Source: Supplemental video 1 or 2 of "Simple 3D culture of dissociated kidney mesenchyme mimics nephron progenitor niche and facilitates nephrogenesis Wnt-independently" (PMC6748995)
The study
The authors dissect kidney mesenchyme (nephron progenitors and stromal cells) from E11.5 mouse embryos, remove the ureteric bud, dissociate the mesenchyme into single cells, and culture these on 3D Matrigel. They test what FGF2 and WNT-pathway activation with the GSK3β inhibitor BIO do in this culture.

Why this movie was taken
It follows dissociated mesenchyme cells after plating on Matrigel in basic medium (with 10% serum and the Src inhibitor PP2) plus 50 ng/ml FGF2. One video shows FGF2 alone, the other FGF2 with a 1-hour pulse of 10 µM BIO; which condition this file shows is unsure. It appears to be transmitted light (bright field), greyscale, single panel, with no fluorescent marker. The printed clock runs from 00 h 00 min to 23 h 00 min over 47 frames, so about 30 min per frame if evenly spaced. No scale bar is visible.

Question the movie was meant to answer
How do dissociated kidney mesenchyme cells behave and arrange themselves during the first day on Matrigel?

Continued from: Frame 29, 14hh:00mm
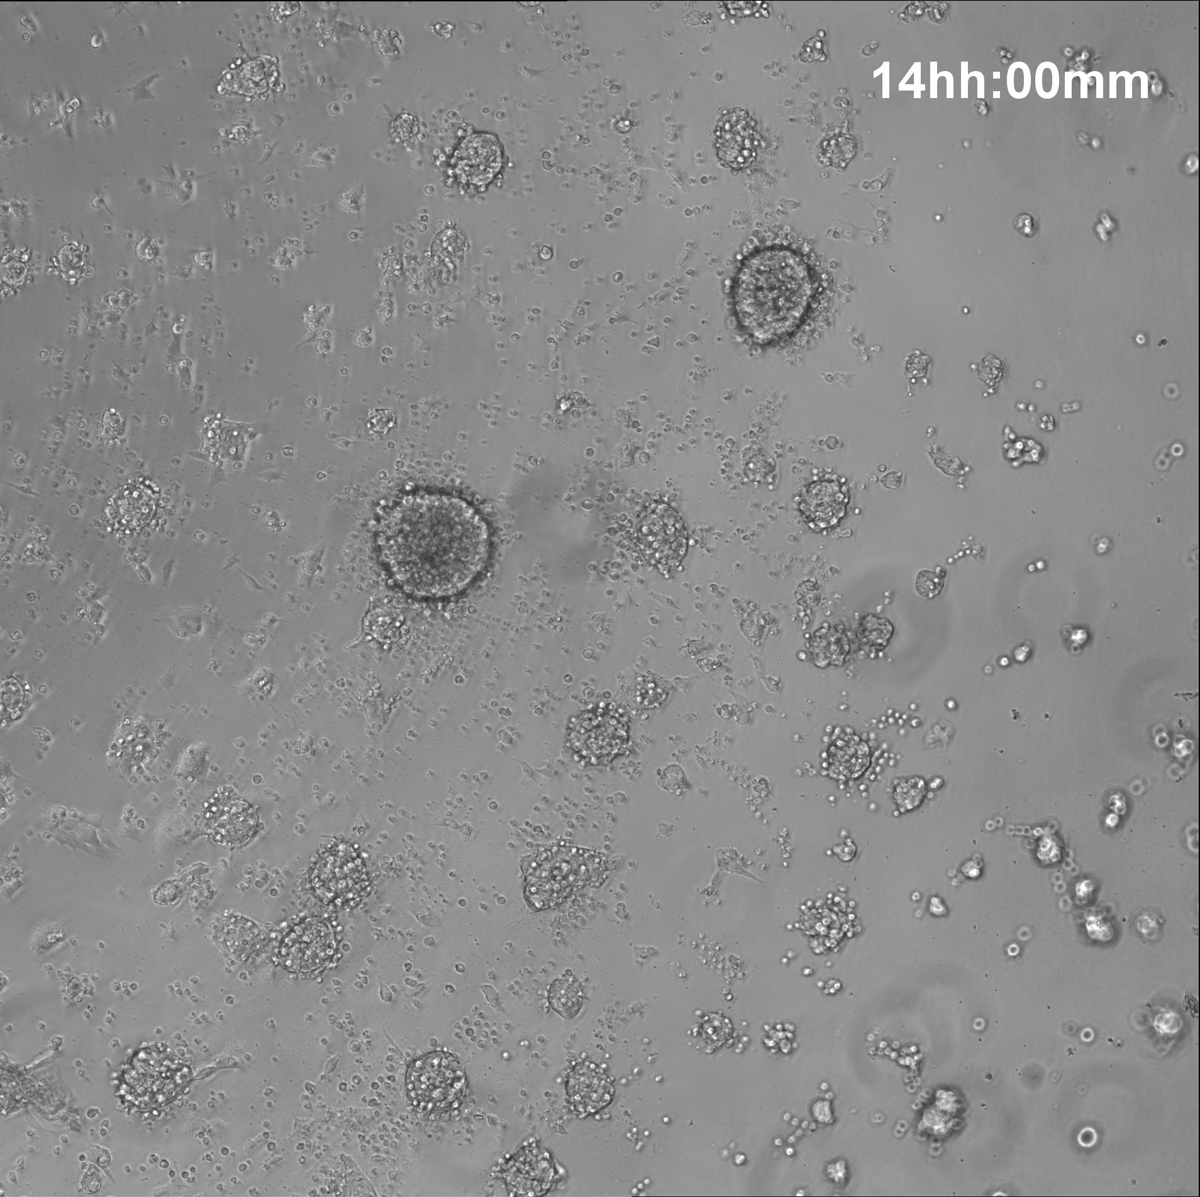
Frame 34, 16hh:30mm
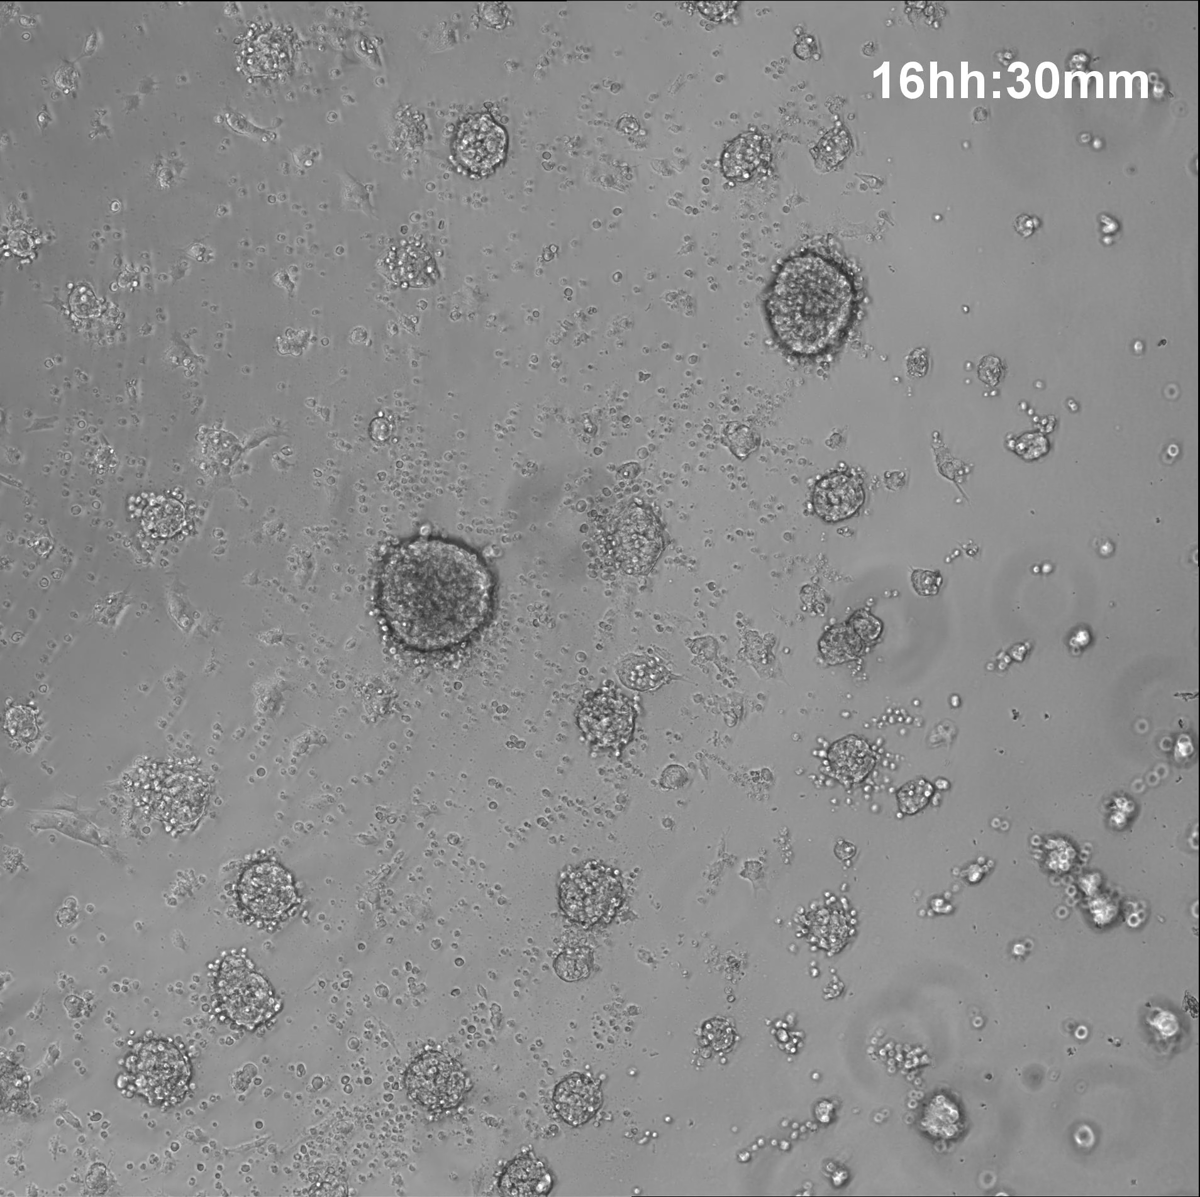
The aggregates are now moving and absorbing neighbours as cohesive units. The largest mass shifts by over a quarter of its own width toward the small cluster at its fringe, nearly all of it between 14:30 and 15:30; that cluster flattens against it by 14:30 and is no longer distinct by about 15:00. The mass keeps going for about half an hour afterwards, then settles, and stays round throughout, so collective migration or uneven traction through the gel probably adds to simple fusion. The upper mound travels slightly farther, about 40% of its own width, with no partner merging into it. It sharpens a blunt point around 15:00, then relaxes to an oval, suggesting a brief tether or local pull resisted by surface tension.

Among the three lower clusters, two fuse by 15:00, but the one touching them pulls away, so contact can be reversible before adhesion matures. Another pair joins by 15:30 and remains loose, while the wedge rounds up. The bridged pair tightens into a shared outline with a visible seam. Several smaller aggregates now show a defined core with refractile cells outside, so that segregation is not peculiar to the largest. No clear lumen is visible.

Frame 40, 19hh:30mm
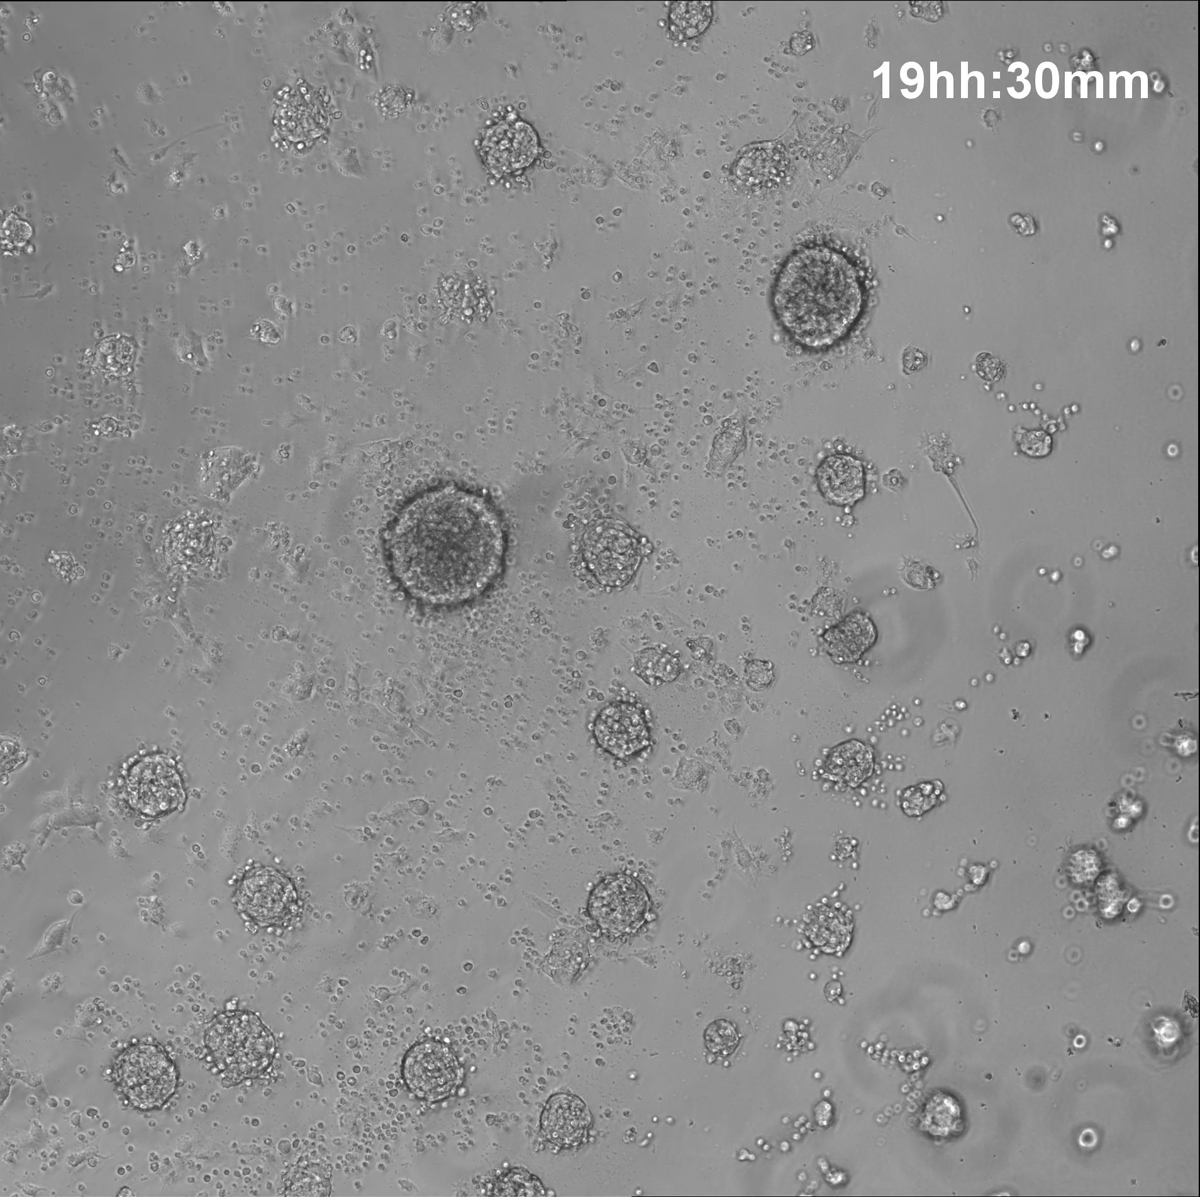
Aggregates are still rounding up, but some smaller ones now loosen and spread onto the gel, so cohesion competes with substrate adhesion. The upper mound relaxes from a slightly angular oval to near-circular. The bridged pair loses its seam and finally shares one compact body, many hours after contact; the loose pair has condensed into a round cluster by about 17:30, and the patch beside the largest mass compacts by 19:00.

In contrast, a small cluster above the largest mass tightens until about 18:00, then becomes looser. Near the upper mound, another flattens beside spread cells, and a small, flattened clump in the sparse region lengthens a thin process until it reaches a neighbouring group of cells. Stronger integrin traction or weaker cell-cell adhesion could explain this; stromal identity remains a guess.

The largest mass nearly stalls, then jumps about a third of its width after 19:00 while the upper mound and a small cluster nearby stay put, probably because an attachment gave way or traction became unbalanced. Both mounds show a paler rim around a darker core, which could be a surface layer or simply thinner dome edges; no lumen is evident.

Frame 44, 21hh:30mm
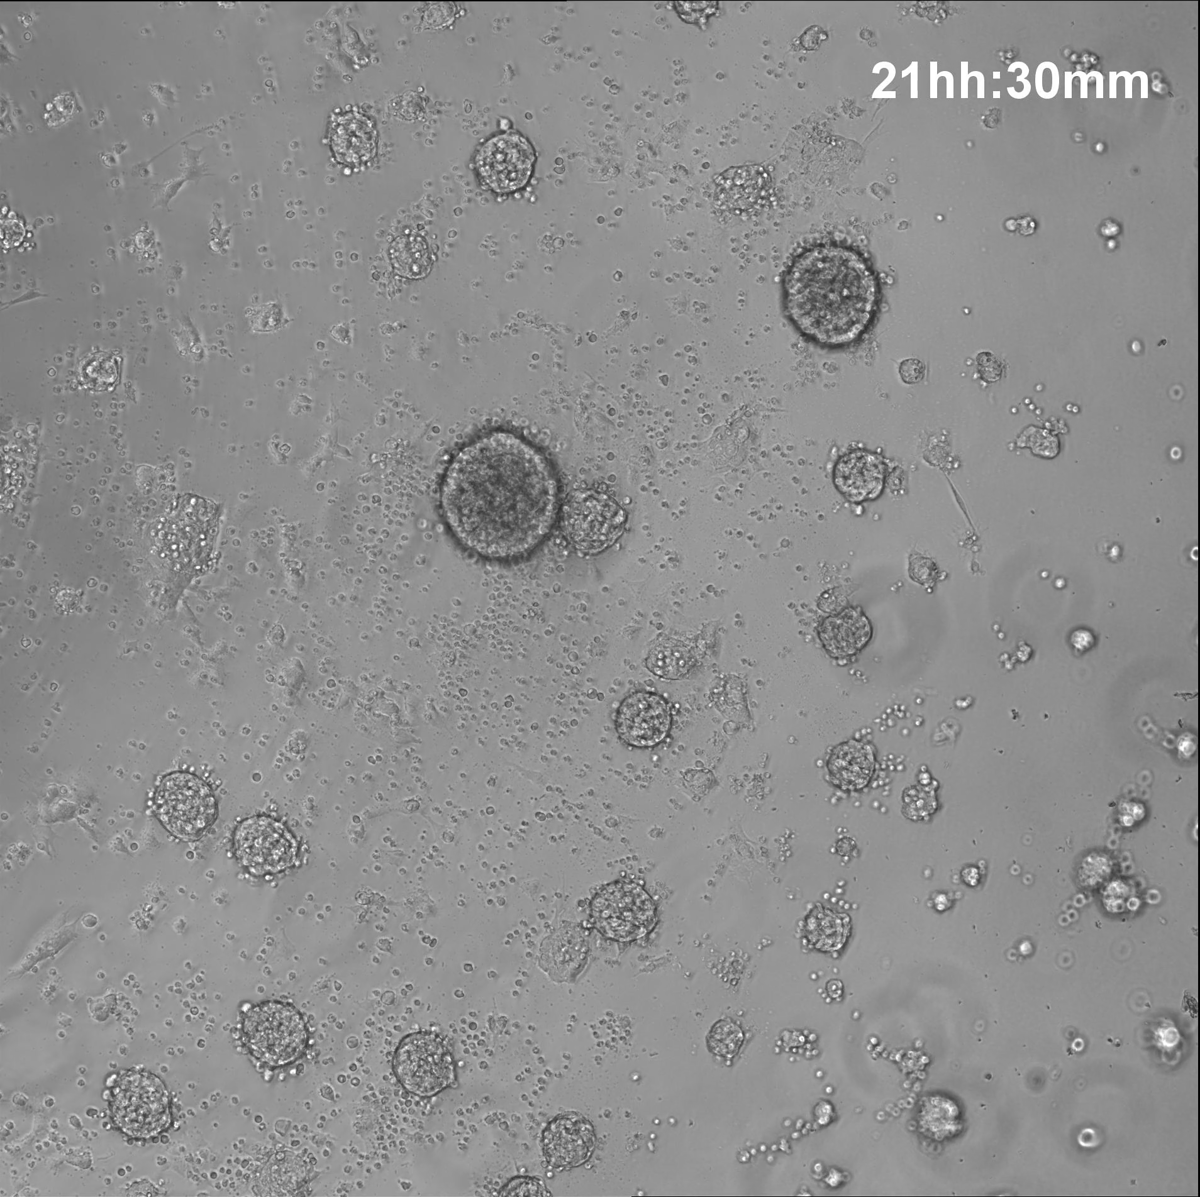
Aggregates are travelling as units over the gel, and their meetings now bring compact bodies together rather than loose cells. The largest mass advances in steps: about a sixth of its width by 20:00, little over the next hour, then more than a third in the last half hour, which brings it against the small aggregate beside it. That partner has drifted only modestly toward it. Both keep their outlines, so this is contact, not fusion. The stop-and-go pace fits traction building and an attachment then giving way, though pull through the gel could help.

Movement is not simply mutual attraction: two rounded aggregates in the lower field converge steadily until nearly touching, while another neighbouring pair separates.

Adhesive states also still differ. The loosened cluster above the largest mass shifts and tightens into a rounded body by 21:00, so loosening need not be permanent. Two flattened patches join by 21:00 but stay angular and spread, and a patch between the mounds flattens further, as if gel adhesion outweighs cohesion there. The upper mound barely changes. No lumen is evident.

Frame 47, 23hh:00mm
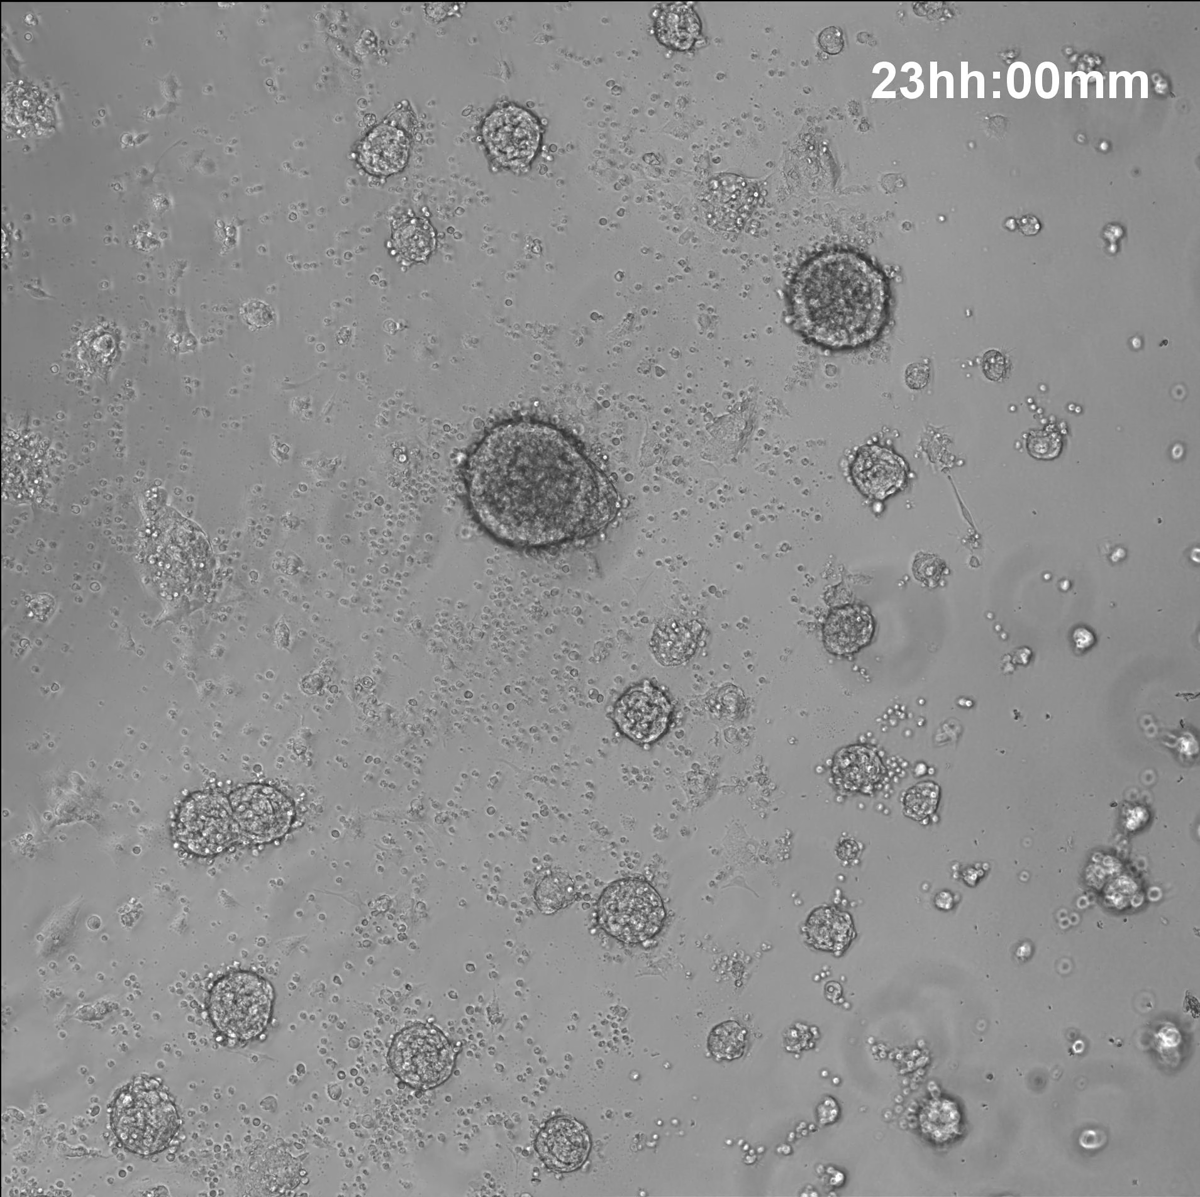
The largest mass now absorbs the small aggregate it had just touched, so contact turns into fusion within 1.5 hours. By 22:00 the smaller body is flattened against it, by 22:30 it forms a cap, and by 23:00 the two share a teardrop outline with only a faint internal boundary. The small partner does most of the deforming, as expected if it is less cohesive or under lower surface tension, though some overlap in projection is possible.

The two converging aggregates in the lower field swing toward each other, meet by 22:30, and are pressed into a doublet with a visible cleft, so their adhesion lags behind contact. Nearby, a flattened cluster leaves its larger neighbour and rounds up, while other spread patches stay on the gel.

After a day the dispersed cells have rebuilt cohesive aggregates, with many singles still outside. The upper mound's pale rim remains distinct, but polarity, lumens and tubules are not shown, and the treatment cannot be told.

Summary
Dissociated E11.5 kidney mesenchyme cells rebuild cohesive tissue from almost no organisation. At 00:00 they are round cells in loose, ragged islands. By 02:30 some have spread into spindles on the laminin-rich gel while islands contract, and by 05:00 the network has broken into separate clusters, each gathering cells it already touches. Between 06:00 and 08:00 neighbouring clusters fuse, and by 10:00 the largest mass is nearly round. The upper mound first rounds at about 13:30, is pulled out again, and is near-circular by 19:30; smaller aggregates follow.

The upper mound travels from early on, by about its own width between 08:30 and 14:00. From 14:30 the largest mass and several smaller aggregates also move and fuse as units, while some smaller ones loosen or flatten from about 18:00. By 23:00 the largest mass is absorbing a neighbour, and two lower aggregates form a doublet. Both mounds widen by roughly a tenth in diameter between 14:00 and 21:30, through growth, uptake of neighbouring cells or flattening.

Cadherin adhesion and actomyosin tension probably drive compaction, opposed by integrin traction on the gel; none of these was imaged. FGF2 probably supports survival, but its effect cannot be isolated here.

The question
The movie answers the question clearly for behaviour and arrangement. The cells attach, contract into local clusters (00:00 to 05:00), fuse and round up (06:00 to 14:00), then move and merge as compact aggregates (14:30 to 23:00). The end state is rounded aggregates of very unequal size, amid many single cells and some spread patches. The first frame shows the scattered start, 05:00 the condensing network, and 14:00 and 23:00 the aggregates.

The movie answers only partly what this organisation means. Without markers it cannot separate progenitors from stroma, and it shows no definite lumen, tubule or polarity. The paper's companion movie behaves differently: it starts sparser, its cells stay rounder, and its aggregates remain small, irregular, often linked by chains of cells, and almost stationary after 14:00. In cultured nephron progenitors, strong GSK3β inhibition turns dispersed, motile cells into tight aggregates (PMC11463967), so the more compact culture here might be the one given BIO. That is only a guess: neither file names its condition, the seeding differs, and a 1-hour pulse is not continuous inhibition.

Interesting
1. Aggregates travel as units, in stops and starts. The largest mass jumps about a third of its width after 19:00 and again after 21:00, while the upper mound hardly moves. This could be collective traction with sudden detachment, or uneven gel pull. I am confident of the motion, not of the cause. Beads in the gel (traction microscopy) and integrin or myosin inhibition would test it.

2. Refractile cells stay outside a sharp aggregate boundary, clearly so by 11:00. They could be less cohesive stroma, dying cells or late joiners. The segregation is clear; identity is unknown. Six2 and Foxd1 lineage reporters with a live death dye would separate these.

3. Fusion speed varies widely. The largest mass largely envelops a small partner within about 1.5 hours of contact, whereas the bridged pair stays two-lobed for many hours. Size, surface tension or cell state could set the pace; in spheroids from other tissues, higher surface tension did not mean faster fusion, and matrix at the surface may slow it (PMC7387529). I am moderately sure, from few events. Pairing size-matched aggregates, with and without BIO, and imaging cadherin and myosin would test this.

